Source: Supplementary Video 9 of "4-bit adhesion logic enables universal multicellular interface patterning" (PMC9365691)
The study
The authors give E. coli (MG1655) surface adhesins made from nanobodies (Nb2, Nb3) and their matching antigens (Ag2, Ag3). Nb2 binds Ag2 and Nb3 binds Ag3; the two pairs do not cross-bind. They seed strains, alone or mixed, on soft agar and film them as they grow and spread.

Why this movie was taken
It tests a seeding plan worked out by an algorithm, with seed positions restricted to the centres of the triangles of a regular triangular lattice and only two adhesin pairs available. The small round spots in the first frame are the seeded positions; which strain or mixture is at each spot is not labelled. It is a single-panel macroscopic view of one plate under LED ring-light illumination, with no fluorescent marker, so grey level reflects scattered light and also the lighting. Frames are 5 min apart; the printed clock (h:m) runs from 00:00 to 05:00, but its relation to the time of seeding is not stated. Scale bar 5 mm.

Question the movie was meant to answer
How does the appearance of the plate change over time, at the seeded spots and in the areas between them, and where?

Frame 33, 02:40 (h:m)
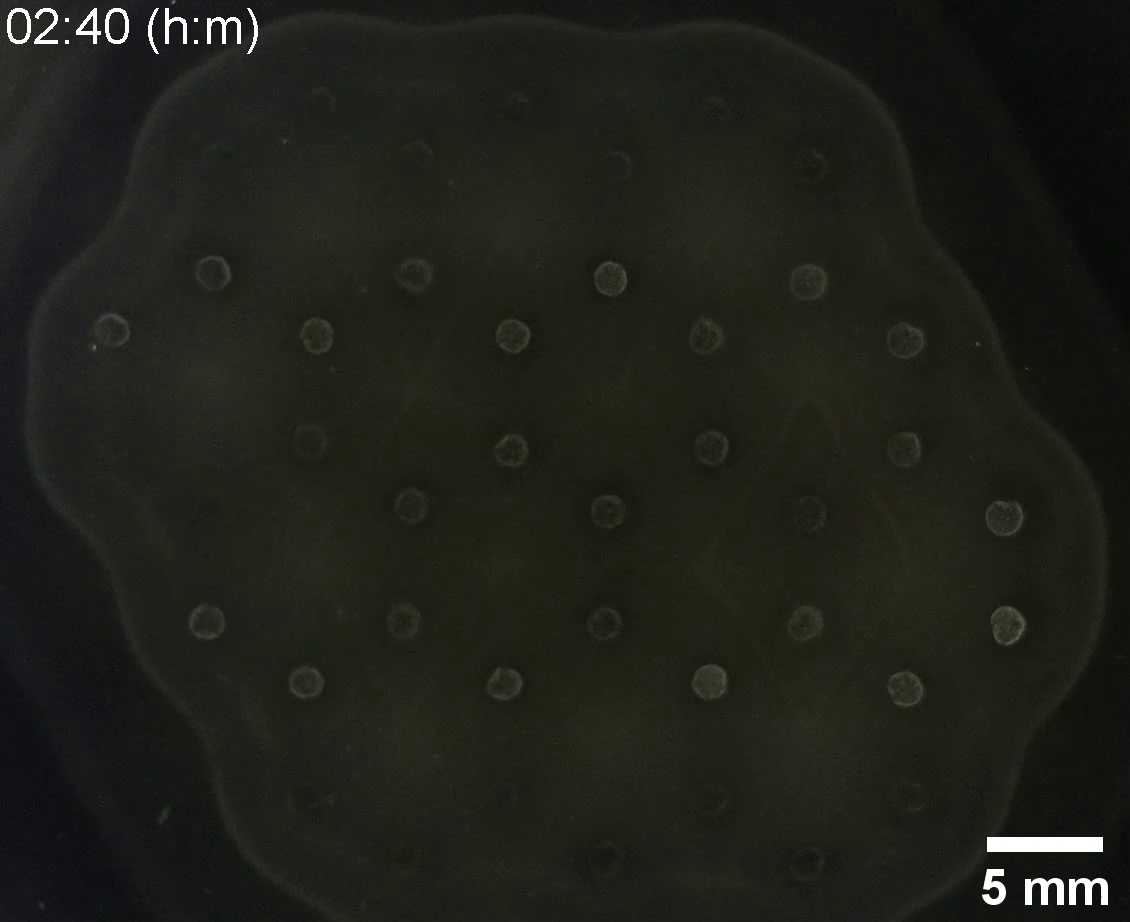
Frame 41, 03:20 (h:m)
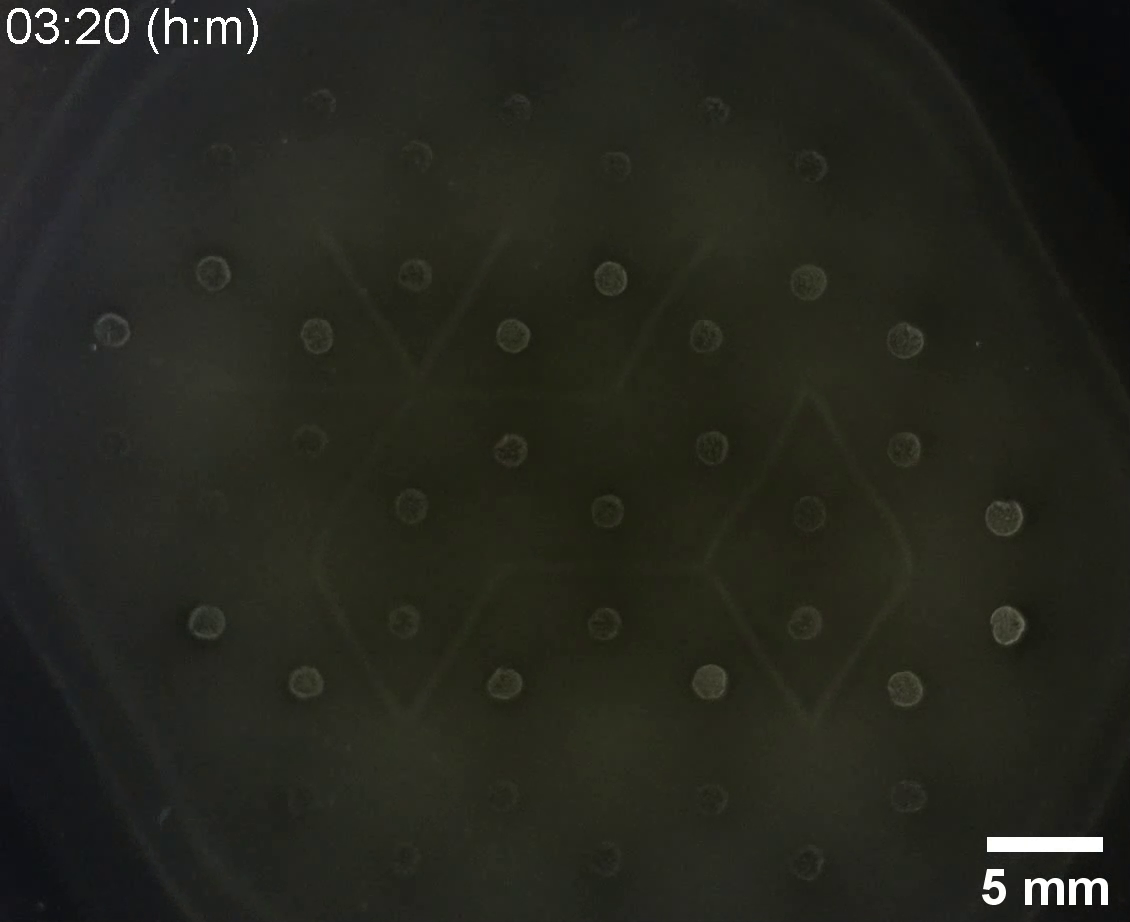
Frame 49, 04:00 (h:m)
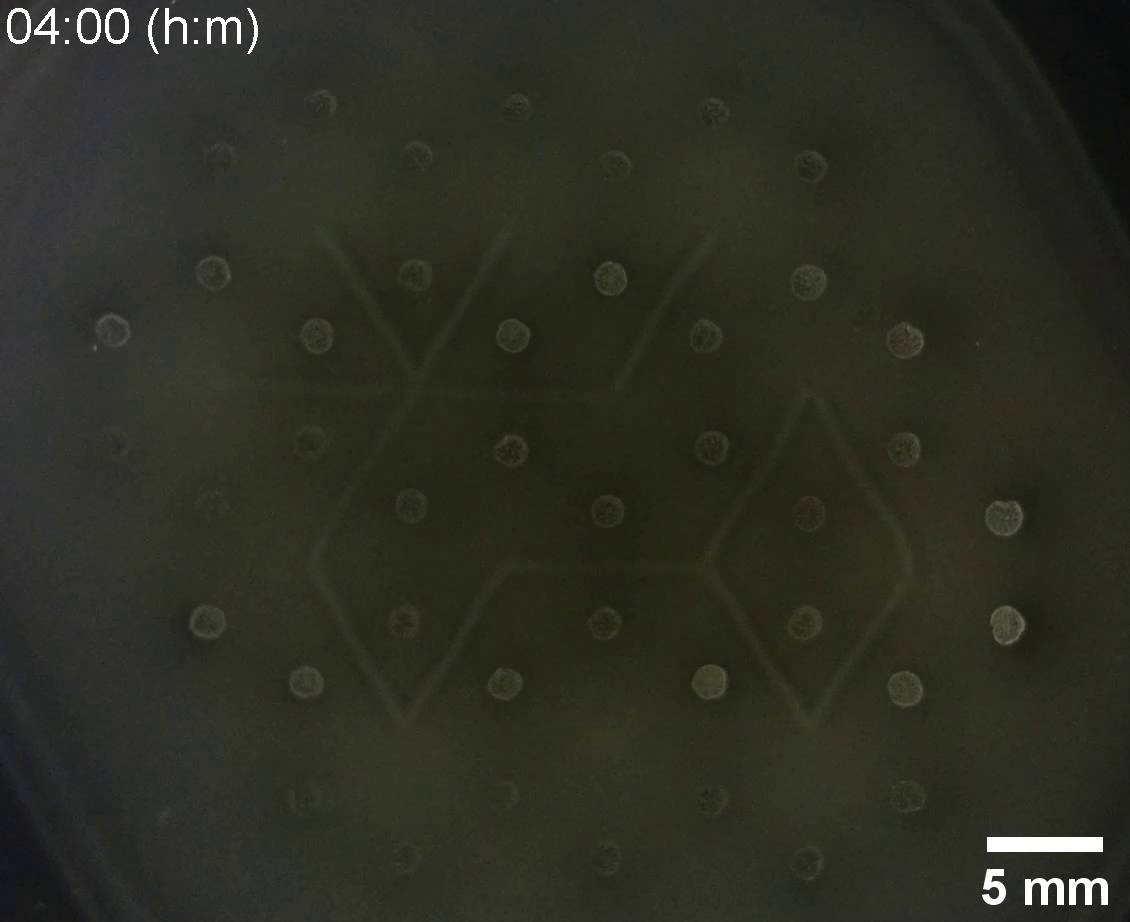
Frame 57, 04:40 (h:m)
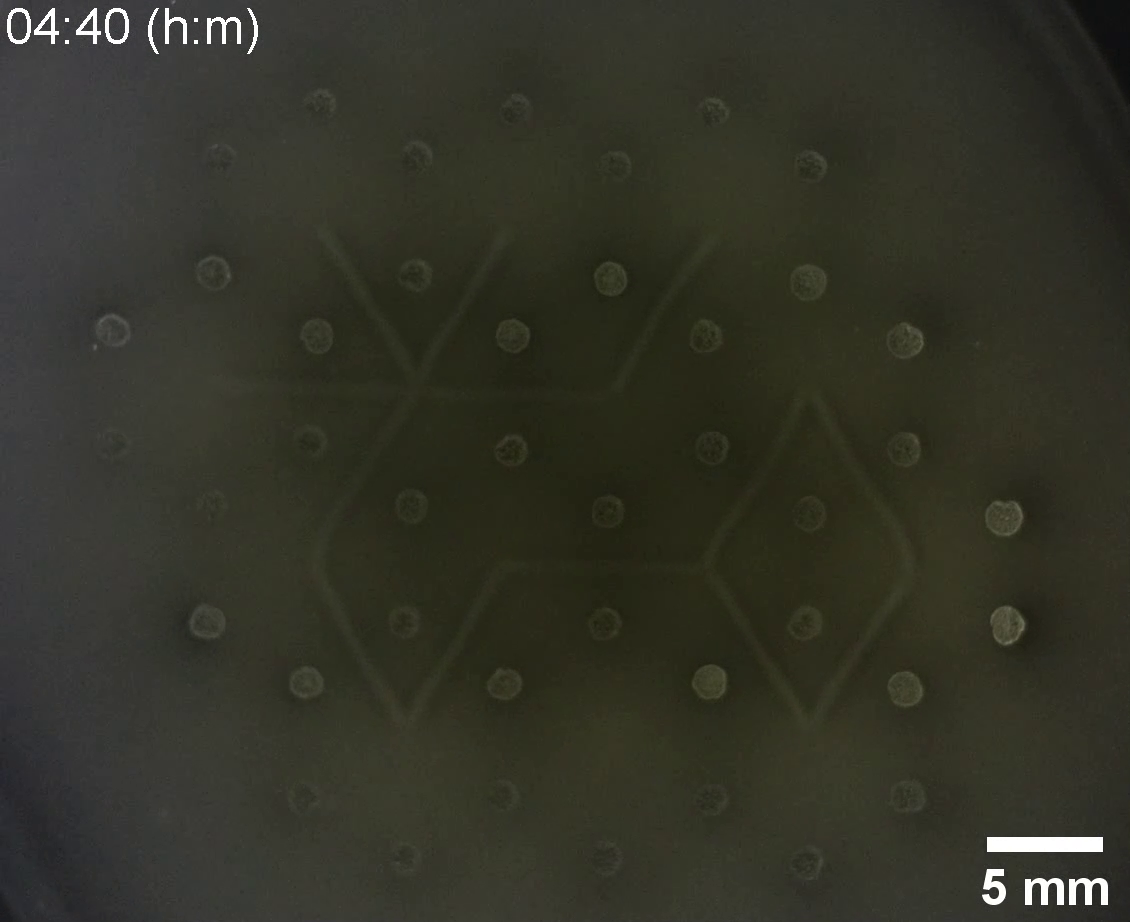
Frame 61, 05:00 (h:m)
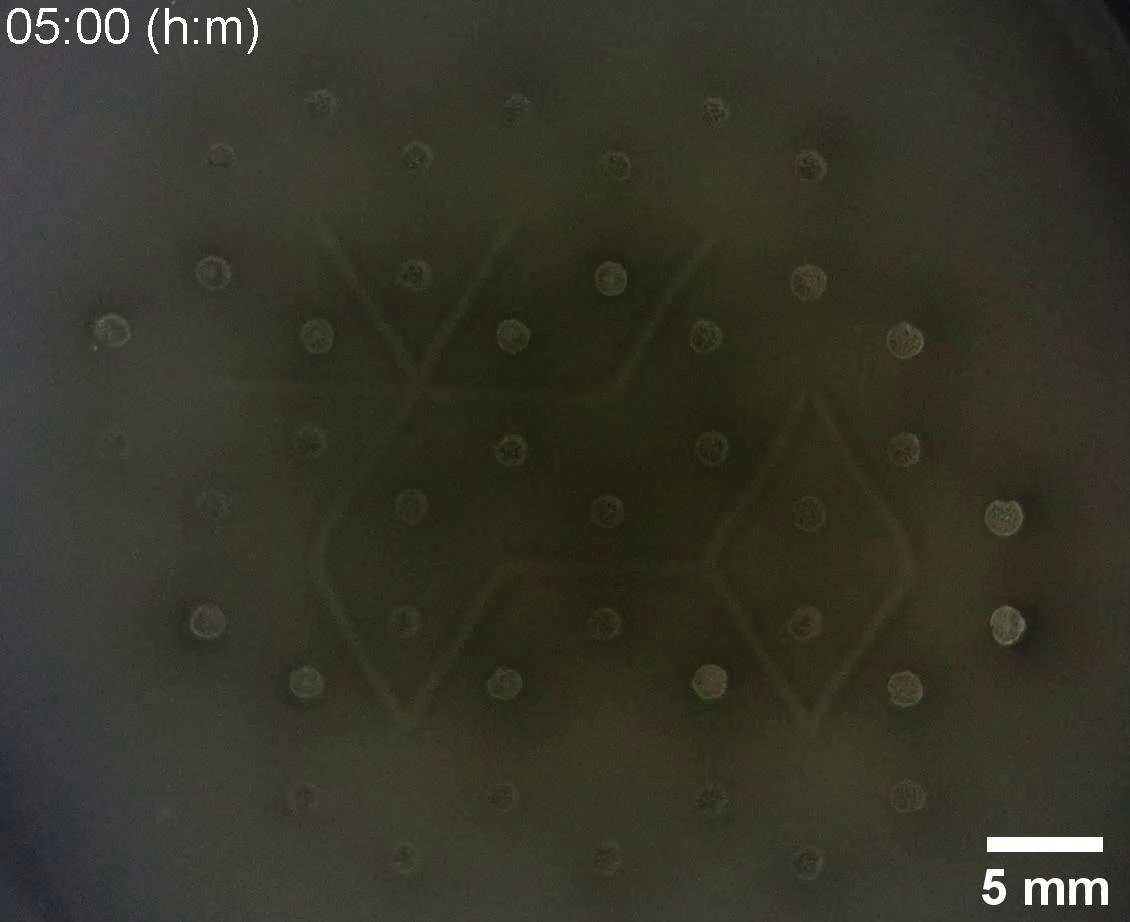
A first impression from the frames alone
Five binding contacts and one silent contact around one ring of six seeds imply a mixed seed. Seen: five lines converge at this point and the contact toward the lower right stays blank to 05:00. Logic: if every seed carried only one of Nb2, Ag2, Nb3 or Ag3, five consecutive binding contacts would alternate one pair around the ring and force the sixth to bind. So if a line means binding, at least one seed probably carries two adhesins or a strain mixture. This would show two orthogonal pairs encoding an odd junction that pure strains cannot make. The alternative is a sixth line below detection.

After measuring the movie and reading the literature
A five-armed junction reveals mixed bacterial seeds
Where six bacterial swarms meet, five borders become visible and one does not; under the pairing rule, single-adhesin seeds cannot do this, and the authors' published map shows that two of the six seeds were planned two-strain mixtures.

Two tests are missing and cannot be run here: reseeding this ring with pure strains, and leaving out one adhesin at a time. The junction is also a single one on a single plate.

Six swarms meet at one point in the left interior. Five of six borders become visible. In the mean of frames 45-61 they stand 3.0 to 6.7 grey levels above their flanks, while the lower-right one stands at 0.09, the lowest of 33 edges measured. Frame by frame it averages -0.02 ± 0.16. An added artificial ridge of 1 grey level returned 0.88, above every blank edge (0.70 at most); a much fainter line is not strictly excluded. All five arms are clear from about frames 41-46; at 35-40 three score only 0.5 to 1.3.

The reader's logic is sound. If a border means complementary adhesins, no ring of single-adhesin seeds, with or without adhesin-free seeds, shows exactly five borders; mixtures allow it, and one is enough. The rule agrees with the one experimental control movie opened (line score 27.2 against 1.7).

The published map gives the answer. Fig. 4e, Fig. S8d and Fig. S10i show the ring as Ag2, Nb2, Ag2, Nb2+Nb3, Nb3, Ag3+Nb2. The pairing rule then gives five lines and a blank between Nb2+Nb3 and Nb3. Across the pattern, map and rule match 32 of 32 testable edges: 13 lines and 19 blanks. Two mixed seeds were thus planned here, because the algorithm adds an adhesin to downward-pointing triangles to make horizontal borders. Methods say each strain carried at most one adhesin, so these are strain mixtures.

That the plate followed the map is inferred. Seed brightness does not help: the Ag3+Nb2 seed is as dim as adhesin-free seeds, and two seeds drawn as adhesin-free are bright. Neither of those two is in this ring.

The principle is printed as well. Text S2 and Fig. S8c explain that the last contact of a closed ring is forced with one pair and freed by a second. The nearest other paper opened, PMC9892004, uses double-receptor mammalian cells as bridges. The finding is correct, but it is what the experiment was designed to show.

One by-product might be measured properly. All four borders that involve a mixed seed are about half as bright as the nine that do not. Three of the four are horizontal and none of the nine is, so lighting could contribute, and the paper already expects weakening by dilution. The cause is untested.

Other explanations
(1) A sixth line exists below detection (about 1%): not in the design; per-frame mean -0.02 ± 0.16. A line fainter than about 1 grey level is not fully excluded. (2) Pure strains, with timing or geometry suppressing one line (about 2%): no reseeding test exists here; against it, map and rule match 32 of 32 edges. (3) A null seed in the ring: excluded if the pairing rule holds, since no such ring gives five lines. (4) Lighting hides that arm: unlikely; three parallel arms are bright, 5.71-6.98. (5) Lines are not adhesion: against, Video 1 (1 of 1 control pair) and the paper's non-complementary and uninduced controls in Fig. S11 (caption read).

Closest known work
PMC9365691 (source, opened): same pattern, same junction, same logic; it does not discuss this one vertex in the passages read or measure its arms. PMC9892004 (opened at passages): mammalian cells with orthogonal synthetic adhesion molecules, in which cells carrying two receptors bridge or close three-cell cycles; cell assemblies, not swarm borders, and no silent contact in a ring. PMC11335339 (opened at passages): biophysics of this adhesin toolbox; no swarm junction in the passages found. PMC9825185 (abstract only): nanobody/antigen adhesion for conjugation. Nothing is left as new in the finding itself.

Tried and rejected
Averaging 17 frames, sub-segments and injected ridges to find a sixth line: none. Null seeds as a way to five lines: none by enumeration. Repeated frames: none. Hand-placed arm ends gave lower scores for slanted arms (lower left 1.58 at fixed position); replaced by one lattice fit for all edges. Seed brightness as a readout of seed identity: fails. Video 8: simulation, cannot test this plate. My earlier statement that a sixth line one tenth as bright would be seen was too strong; other blank edges reach 0.70.

